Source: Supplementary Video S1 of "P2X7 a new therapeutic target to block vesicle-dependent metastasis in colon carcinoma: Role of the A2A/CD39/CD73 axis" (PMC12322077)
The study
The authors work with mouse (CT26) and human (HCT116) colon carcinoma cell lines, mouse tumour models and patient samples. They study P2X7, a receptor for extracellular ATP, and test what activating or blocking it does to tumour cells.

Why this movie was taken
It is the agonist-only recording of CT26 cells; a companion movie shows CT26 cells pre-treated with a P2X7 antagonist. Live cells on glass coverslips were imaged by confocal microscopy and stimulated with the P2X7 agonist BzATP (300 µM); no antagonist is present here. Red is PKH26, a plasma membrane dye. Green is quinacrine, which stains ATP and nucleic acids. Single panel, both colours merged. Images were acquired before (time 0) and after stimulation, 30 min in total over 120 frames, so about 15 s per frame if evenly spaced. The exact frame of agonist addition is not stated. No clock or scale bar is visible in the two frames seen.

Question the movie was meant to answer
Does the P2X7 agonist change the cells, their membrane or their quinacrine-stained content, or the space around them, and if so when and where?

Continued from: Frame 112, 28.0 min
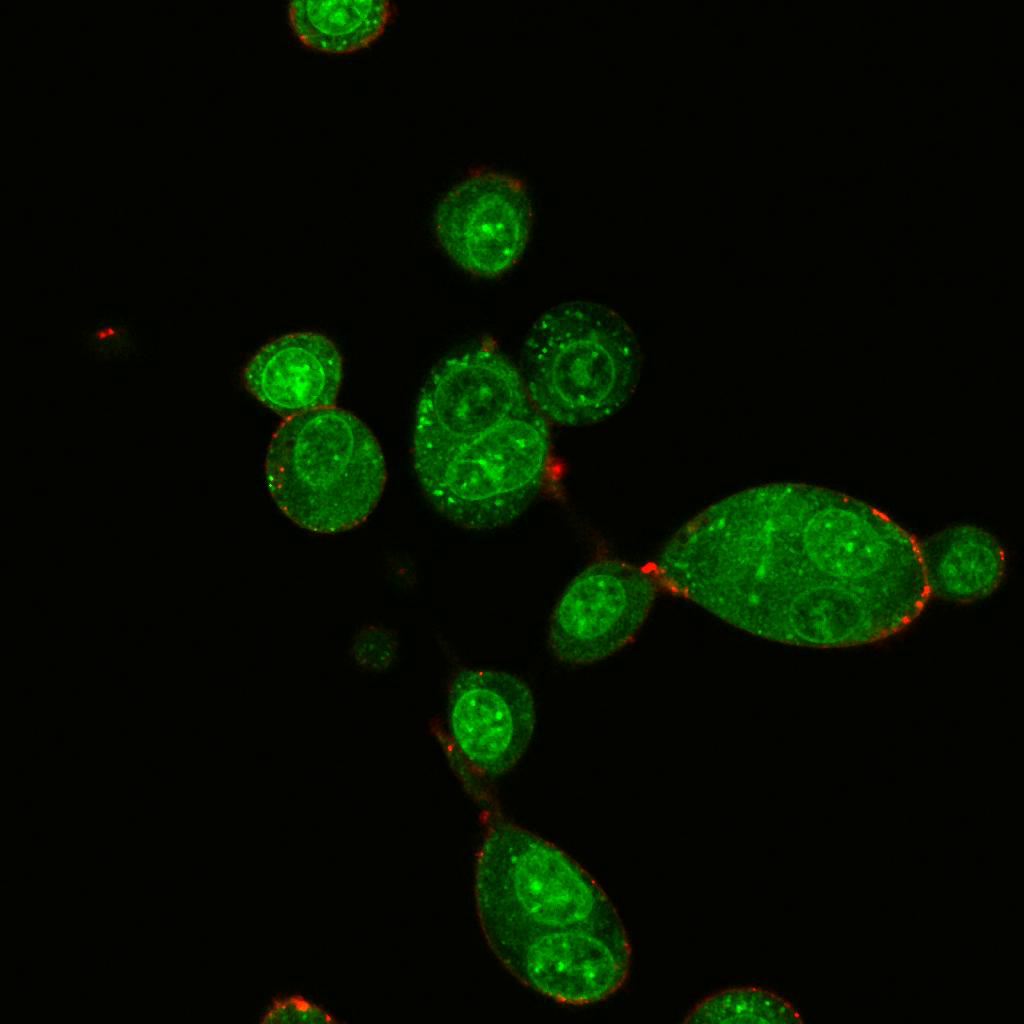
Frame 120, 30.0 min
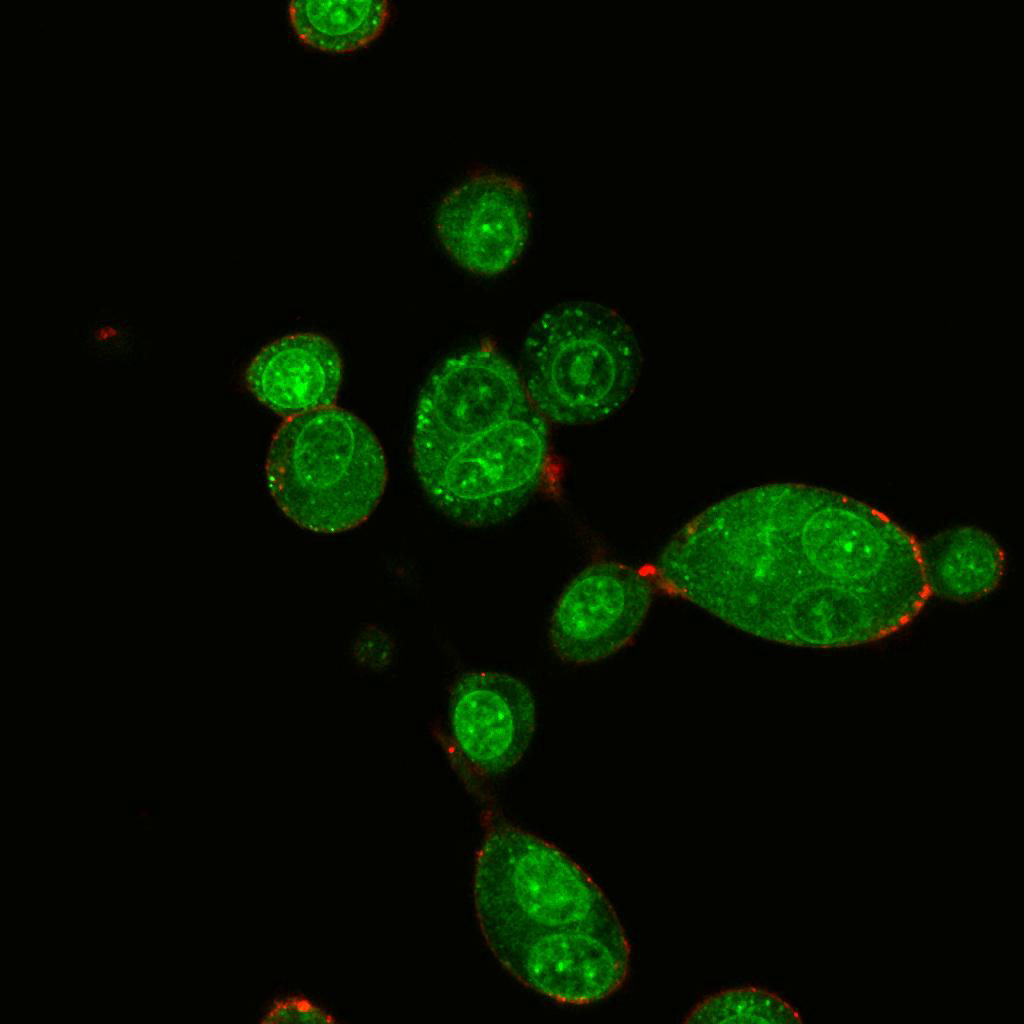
The CT26 cells end the recording intact and close to a steady state, with no new response in the last two minutes. Nuclear quinacrine stays on its plateau with chromatin patches and nuclear rims distinct. Puncta persist in the central mass and its neighbour, and no quinacrine reappears outside. The PKH26-rich knot between the spindle-shaped and large cells stays attached, while the patch beside the central mass becomes more diffuse. The isolated particle far from the cells blurs too, so slight defocus explains this better than membrane spreading or shedding.

Over the whole recording, then, the clearest changes are transient quinacrine particles outside the cells and a reversible fall and recovery of diffuse stain inside. The timing fits BzATP arriving near 4 min. Sustained blebbing, lysis and mass vesicle discharge are not seen. In the companion recording, CT26 cells pre-treated with the P2X7 antagonist lose their diffuse stain just as fast, from about 4.5 min, and particles follow at about 6 min. If the antagonist blocked the receptor there, active P2X7 is not needed for the dye loss, and an interaction of the added solution with quinacrine is the likelier cause. That field has fewer fine particles and recovers later and only partly, so a P2X7 contribution to those differences remains open.

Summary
CT26 cells hold quinacrine on nucleic acids and in acidic, possibly ATP-storing vesicles, while PKH26 marks their membranes. P2X7, a channel gated by extracellular ATP, can drive ion fluxes, blebbing and vesicle release in other cells. Here the cells begin as a bridged cluster in nearly clear medium (0 min). Between 4.0 and 4.3 min, probably when BzATP arrives, quinacrine-positive particles enter the medium and all cells begin to dim together. Diffuse stain halves by 4.8 min and reaches about a quarter by 6 min, when particles are most numerous; many vesicular puncta persist and some particles stick to membranes and bridges. Stain then stays low until about 12 min and recovers, most steeply at 13.4–15 min, to or above its earlier level in most cells; the central mass lags. Particles clump, then become almost absent by 16.1 min. This suggests dye moving reversibly between cells and medium, although altered permeability or dye binding could contribute. Afterwards the stain levels off. Some cell profiles shrink or look rounder and thin processes fade by 30 min, partly through focus drift. Sustained swelling, widespread blebbing and lysis are not seen.

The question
The movie answers partly. The extracellular space changes clearly: particles appear at 4.0–4.3 min, peak near 6 min and are gone by 16.6 min. Cellular quinacrine falls and recovers over the same period. PKH26 margins become spottier, but this begins before the particles appear, and blebbing or shedding is not established. Particles are no denser near cells than far away and lack an obvious PKH26 coat, which favours particles formed by or carried in with agonist. Vesicles carried in from cells outside the field remain possible: CT26 cells release ATP-containing microparticles, and in B16F10 melanoma P2X7 silencing cuts shedding at least tenfold (PMC8692914). In the antagonist companion the cells dim equally fast from about 4.5 min, before particles appear there at about 6 min. Assuming the antagonist worked, the dye loss does not need active P2X7. The companion has roughly a quarter of the fine-particle density, and its stain regains only about half by 30 min; one field per condition cannot show whether P2X7 explains that.

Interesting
1. Particles vanish as cells regain stain. BzATP may bind quinacrine outside cells, first in solution and partly as particles, and release it later. Fairly sure the two are linked, unsure of the cause: recovery starts before clearance, and in the companion dimming precedes particles, so particles alone cannot draw the dye out. Test BzATP, its vehicle and quinacrine without cells, then P2X7-knockout cells; a vesicle-membrane marker would identify true vesicles.

2. Nuclear stain falls more than vesicular stain. Acid trapping, known for quinacrine in lysosomes (PMC7464812), may hold dye in vesicles while freely exchanging nuclear dye follows the medium or membrane potential. Fairly sure of the difference, less of the mechanism. Test with bafilomycin, a voltage dye and a separate nuclear stain, using z-stacks.

3. The large cell shows two nuclei by 24–30 min, as does the elongated cell from the start; the central mass may too. This could reflect failed cytokinesis or cell fusion. Fairly sure of binucleation in the first two; any P2X7 link is speculative. Test with three-dimensional membrane imaging, lineage recording and mixed-colour fusion assays with P2X7 knockout.

